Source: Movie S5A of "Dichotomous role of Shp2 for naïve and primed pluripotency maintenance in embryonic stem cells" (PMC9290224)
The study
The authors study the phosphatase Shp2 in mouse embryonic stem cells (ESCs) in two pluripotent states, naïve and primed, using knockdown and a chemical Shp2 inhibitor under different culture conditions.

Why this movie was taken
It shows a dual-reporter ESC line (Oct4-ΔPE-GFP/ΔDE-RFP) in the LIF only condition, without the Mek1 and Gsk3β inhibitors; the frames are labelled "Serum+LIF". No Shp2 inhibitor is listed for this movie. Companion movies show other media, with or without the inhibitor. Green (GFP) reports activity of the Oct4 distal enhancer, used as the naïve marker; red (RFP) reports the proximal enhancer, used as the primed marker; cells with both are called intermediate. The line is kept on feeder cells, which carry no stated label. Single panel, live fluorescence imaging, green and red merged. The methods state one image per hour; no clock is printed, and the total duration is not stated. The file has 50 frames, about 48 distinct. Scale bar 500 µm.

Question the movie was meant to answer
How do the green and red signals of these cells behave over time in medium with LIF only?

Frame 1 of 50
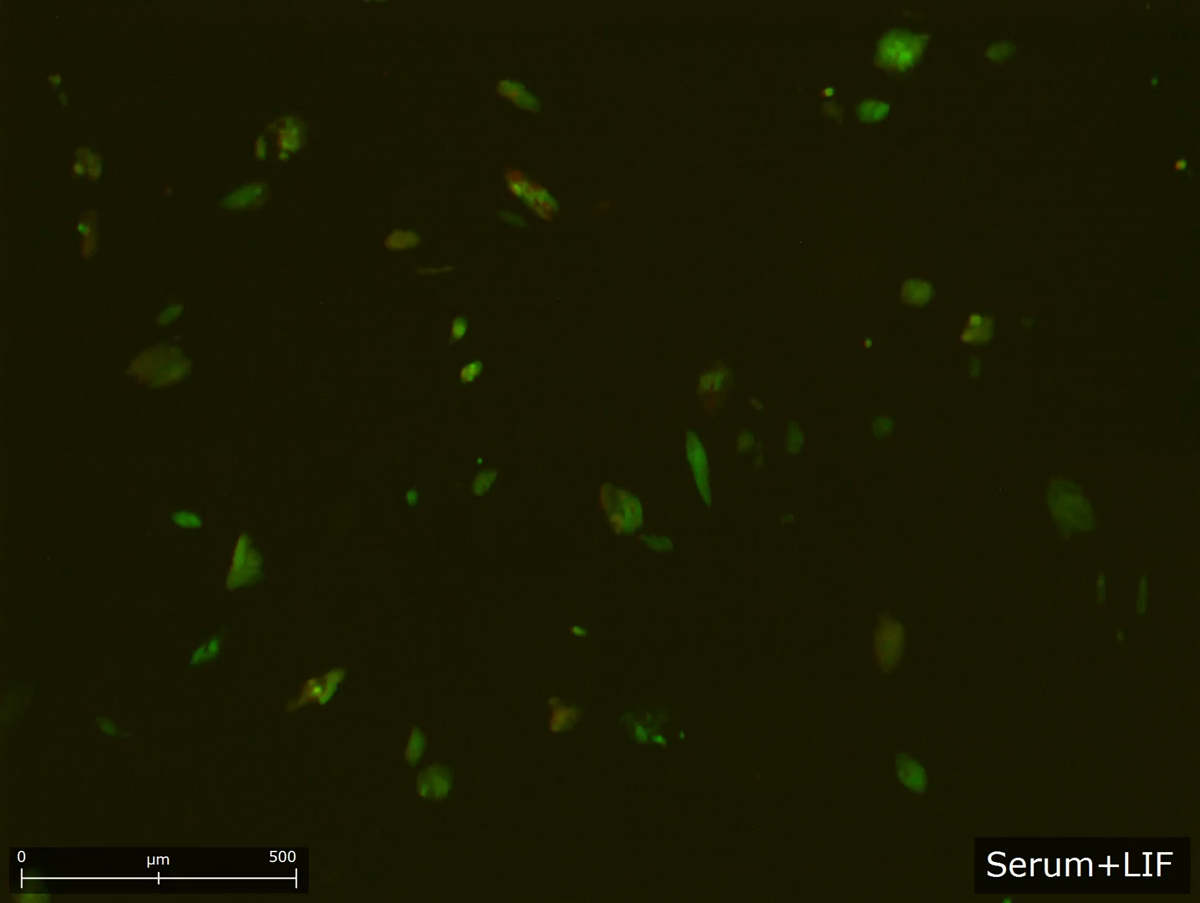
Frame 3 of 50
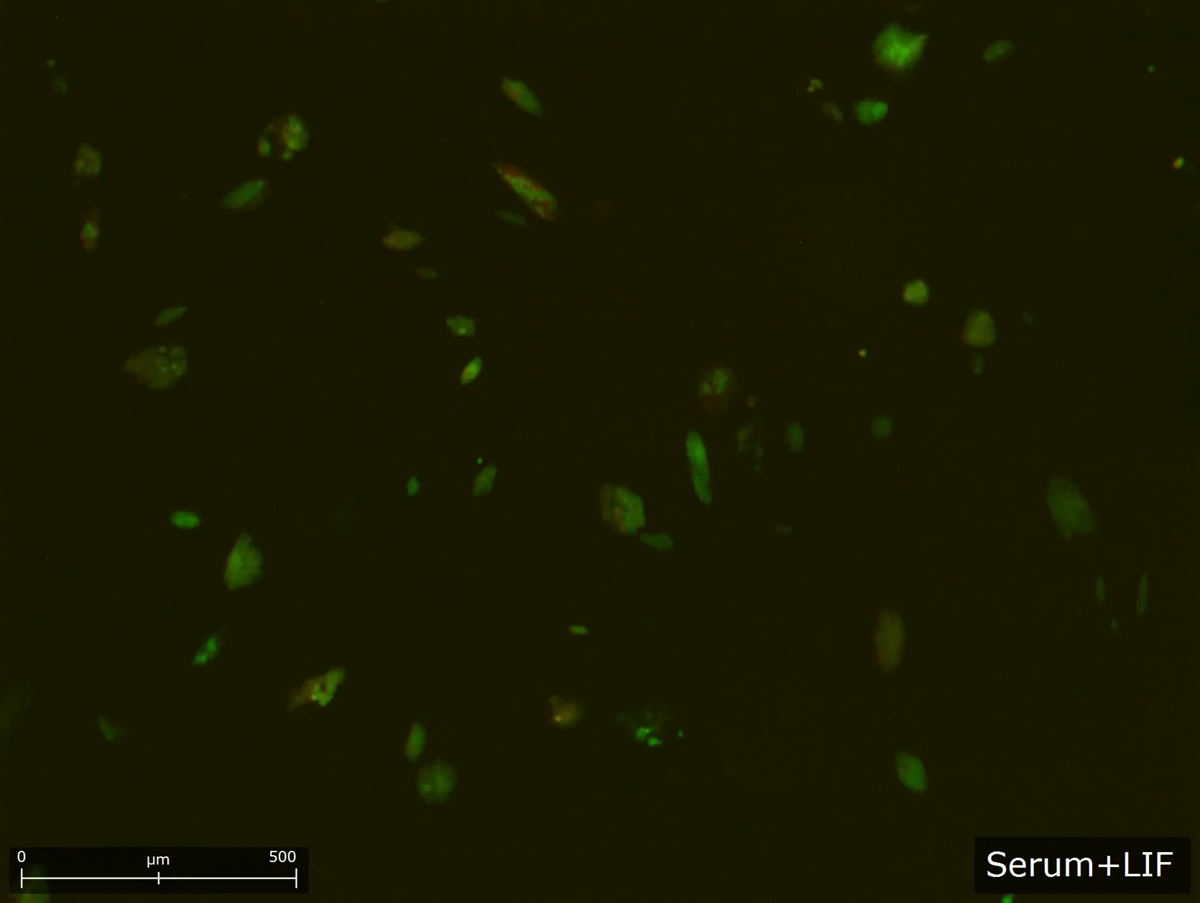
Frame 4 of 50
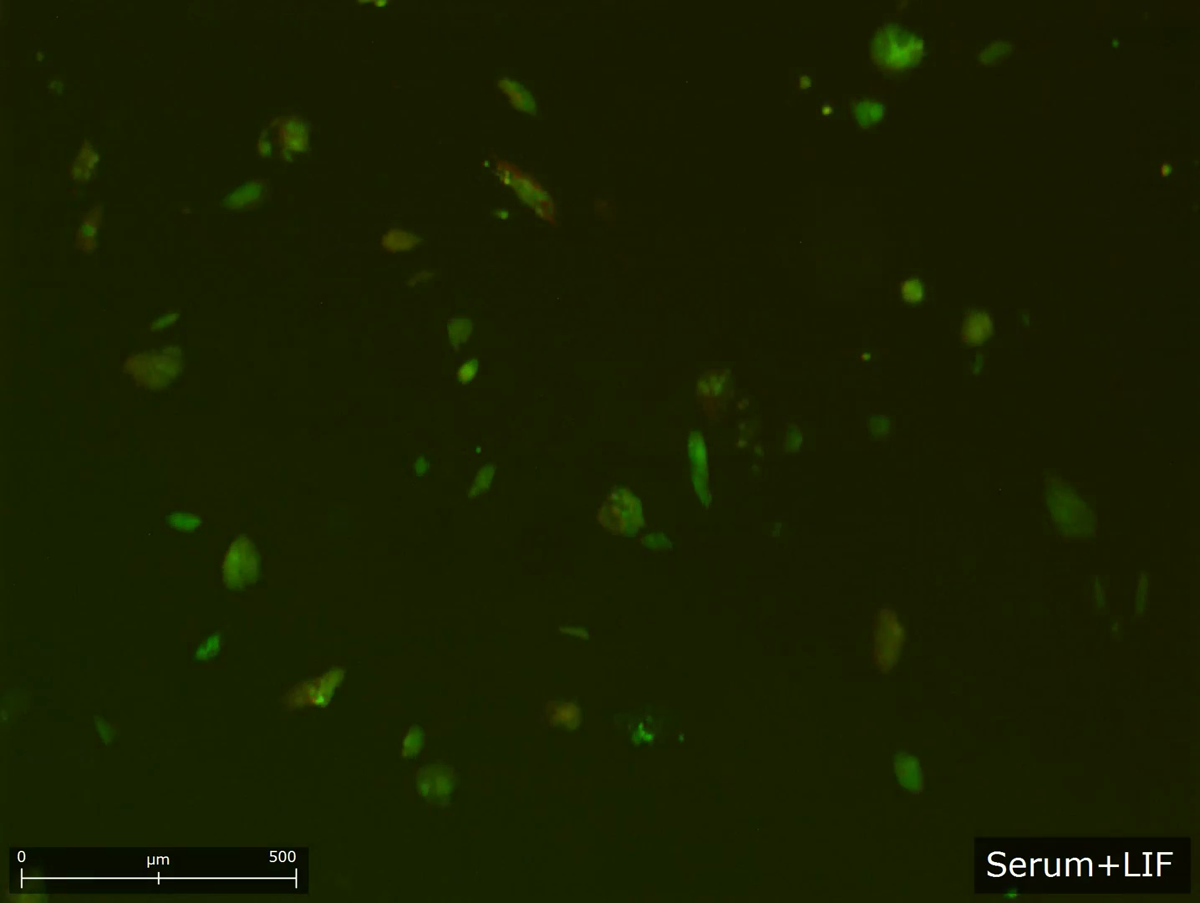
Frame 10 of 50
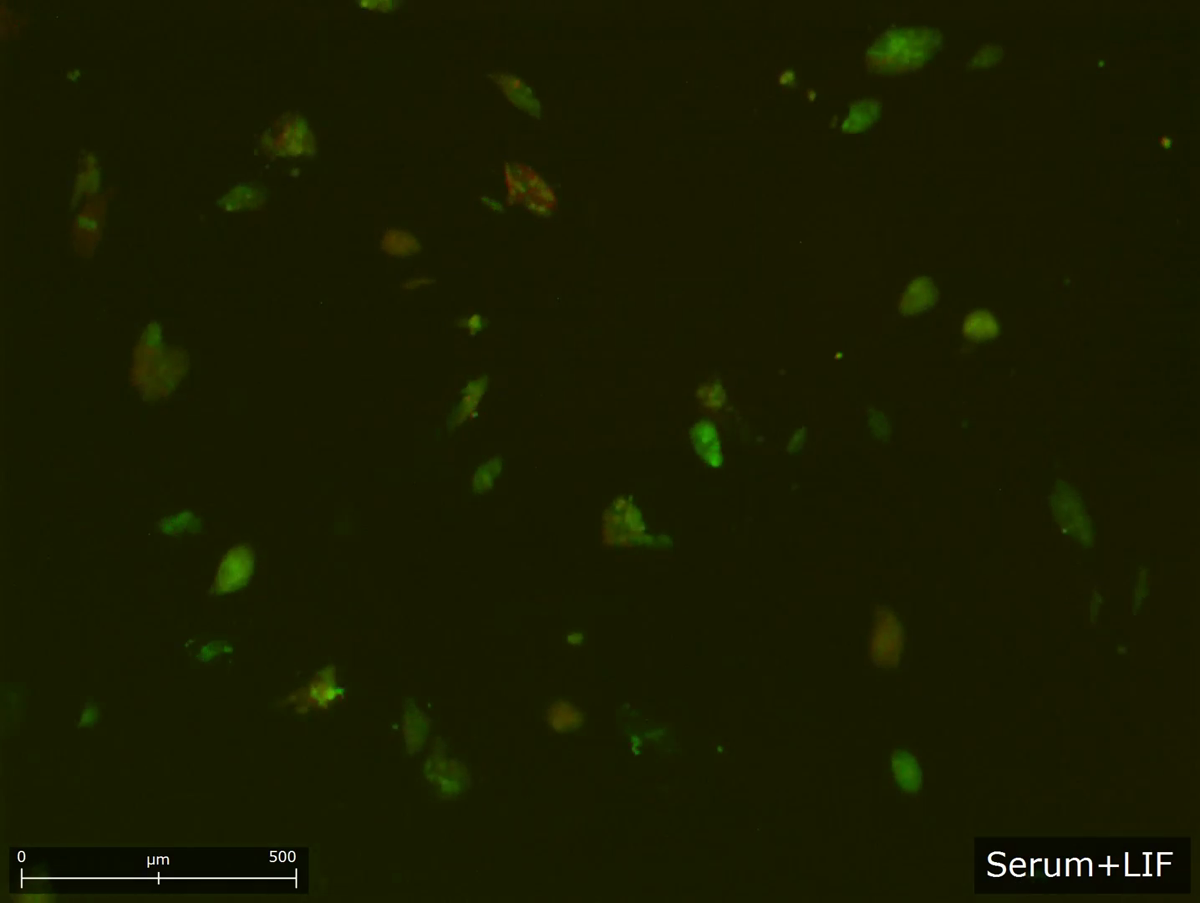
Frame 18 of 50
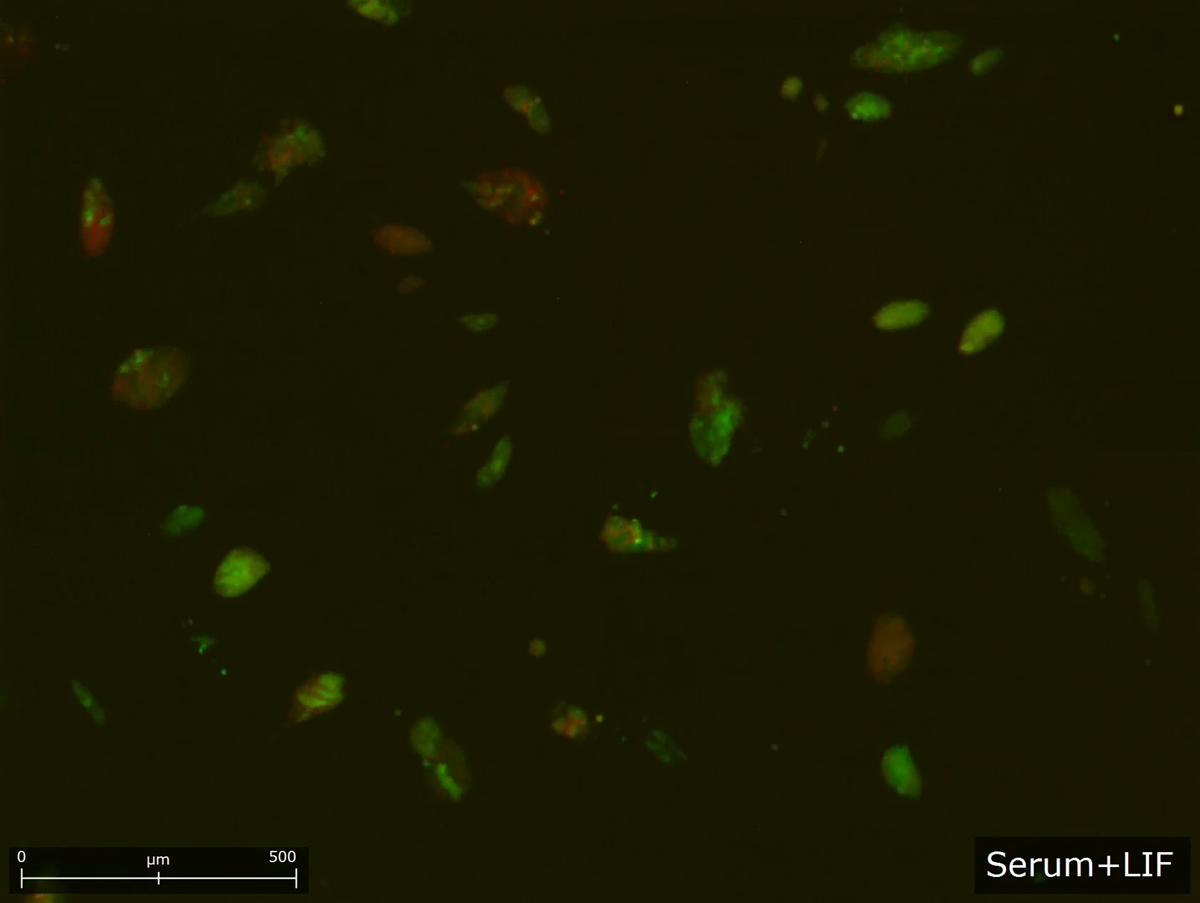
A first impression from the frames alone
Some colonies fade out of both reporters, a fourth outcome beside naïve, primed and intermediate. Seen: the faint right-edge GFP colony dims steadily without a clear RFP phase and without an obvious burst of fragments, and can hardly be found after about frame 40. The thin top colony goes from GFP-leaning to dim orange (about frames 22-31), then faint, then absent by about frame 50. The dim colony above the central pair also fades. GFP-rich colonies brighten over the same period, so field-wide bleaching is a poor explanation. Known: both reporters are driven by Oct4 enhancers, so leaving pluripotency should lose both. Inference: LIF without inhibitors may let some colonies exit silently, either through an RFP phase or directly. A field RFP/GFP ratio cannot see this, because exiting cells drop out of both sums. Extreme flattening, or fluorescent feeder-like cells, remain possible.

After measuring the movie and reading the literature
Some stem-cell colonies lose both colour reporters
In this two-colour stem-cell movie 8 of 35 tracked colonies lost most of their combined green and red glow, but the same happened in all four companion media, including one meant to block differentiation, and fading colonies carried more small bright specks at their edges, so loss or death of cells is at least as likely as quiet differentiation.

What cannot be settled comes first: no movie of this reporter has brightfield, a nuclear marker or a stain, so living dark cells, dead cells and detached cells cannot be told apart.

The fading is real. In 3 of 3 named colonies background-subtracted, integrated GFP falls: about eightfold at the right edge, ninefold in the thin top colony and sixfold in the dim one. Integration excludes simple flattening. An equally faint neighbour rises from 268 to 393 over the same frames, so bleaching is not the cause, and the decline precedes the stage and background jump at frame 33. Across the field, 8 of 35 starting objects end below 0.3 of their starting signal, but only 3 of 16 larger ones.

The named colonies do not share one fate. The thin colony more than doubles its RFP before losing it; the dim one keeps weak, level RFP. Only 1 of 3, at the right edge, dims without a clear red phase, and an orange neighbour confuses its trace. Specks appear at its eroding end and around the dim colony.

If missing inhibitors caused the exit, fading should be rarer in LIF+2i. It is not: 11 of 30 against 8 of 35 (p 0.28). Fading also occurs in 7 of 23, 8 of 22 and 19 of 27 colonies in the other media. A speck test was then run. In frames 15-32, faders carry more edge specks than persisters in four of five movies (LIF only 2.46 against 0.64, p 0.003; LIF+2i p 0.0003), and a visibly fragmenting colony registers as it should, 0.13 to 2.91. The fifth movie is not significant (p 0.09).

Some results go against attrition. The named colonies score 1.02-1.62, below the fader median; the right-edge colony dims diffusely before most specks; a flat bFGF/Activin colony fades with little debris; and colonies can shed specks and still stay bright. Small faders near debris may inflate the score. I therefore give attrition about 60% and silent exit about 28%.

The source paper describes both signals rising in LIF only and draws three states; double loss is not mentioned in what I could see, but Fig S4A, which plots this movie, was not available. The nearest paper opened already names a colony type with neither colour in conventional ESC medium, and incomplete self-renewal in LIF/serum is established. What is left is one colony's time course and a modest caution that field sums hide colonies that drop out, in every medium tested.

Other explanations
1) Silent exit from pluripotency (cells alive, both Oct4 reporters off), about 28%. For: diffuse uniform fade of flat colonies; exit in serum/LIF is known (PMC6213284, PMC5143739). Against: no less frequent in 2i; more specks around faders. Untested: whether living dark cells remain.
2) Already differentiated or feeder-like fluorescent cells with residual reporter, about 10%. For: some faders are large, flat and weak at frame 1. Against: the thin top colony raises its RFP. Untested: OCT4 at the start.
3) Bleaching, focus, display or medium change as main cause, about 2%. Against: a dim and a bright neighbour rise and the decline precedes frame 33. Display and noise floor do limit the last frames.
4) Dilution by flattening alone: rejected for the three named colonies, as integrated signal falls.

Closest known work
Nearest: PMC5143739 (opened): an Oct4 distal/proximal enhancer dual reporter in mouse ESCs in conventional medium; describes a Type IV colony with neither green nor red beside red, mixed and green types, and attributes heterogeneity to spontaneous differentiation. Same: a fourth, double-negative class. Differs: pig enhancers, colours swapped, stills. Left as new here: only the time course by which a few colonies dim.
PMC6213284 (opened): LIF/FCS self-renewal is incomplete; Nanog/Esrrb-low cells commit. Differs: sorted populations; Esrrb-negative cells resemble primed cells.
PMC4725202 (opened): differentiating serum/LIF ESCs die by apoptosis in embryos; no significant difference in death between serum/LIF and 2i after 24 h in vitro. Differs: host embryos, Rex1 reporter.
PMC3798188 (opened): a percentage of ESCs differentiate spontaneously in serum+LIF, and 2i eliminates primed cells. Differs: not this reporter.

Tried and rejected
First registration script gave no output; redone. Flattening: rejected. Bleaching: rejected with a dim rising object. Frame-33 step as cause: rejected by timing. A LIF-only effect: rejected; the only significant difference is more fading in bFGF/Activin+iShp2. Limits: automatic tracking can merge or drop colonies, the threshold (G+R above 7) loses faint ones, one movie per medium, colonies are not independent replicates.

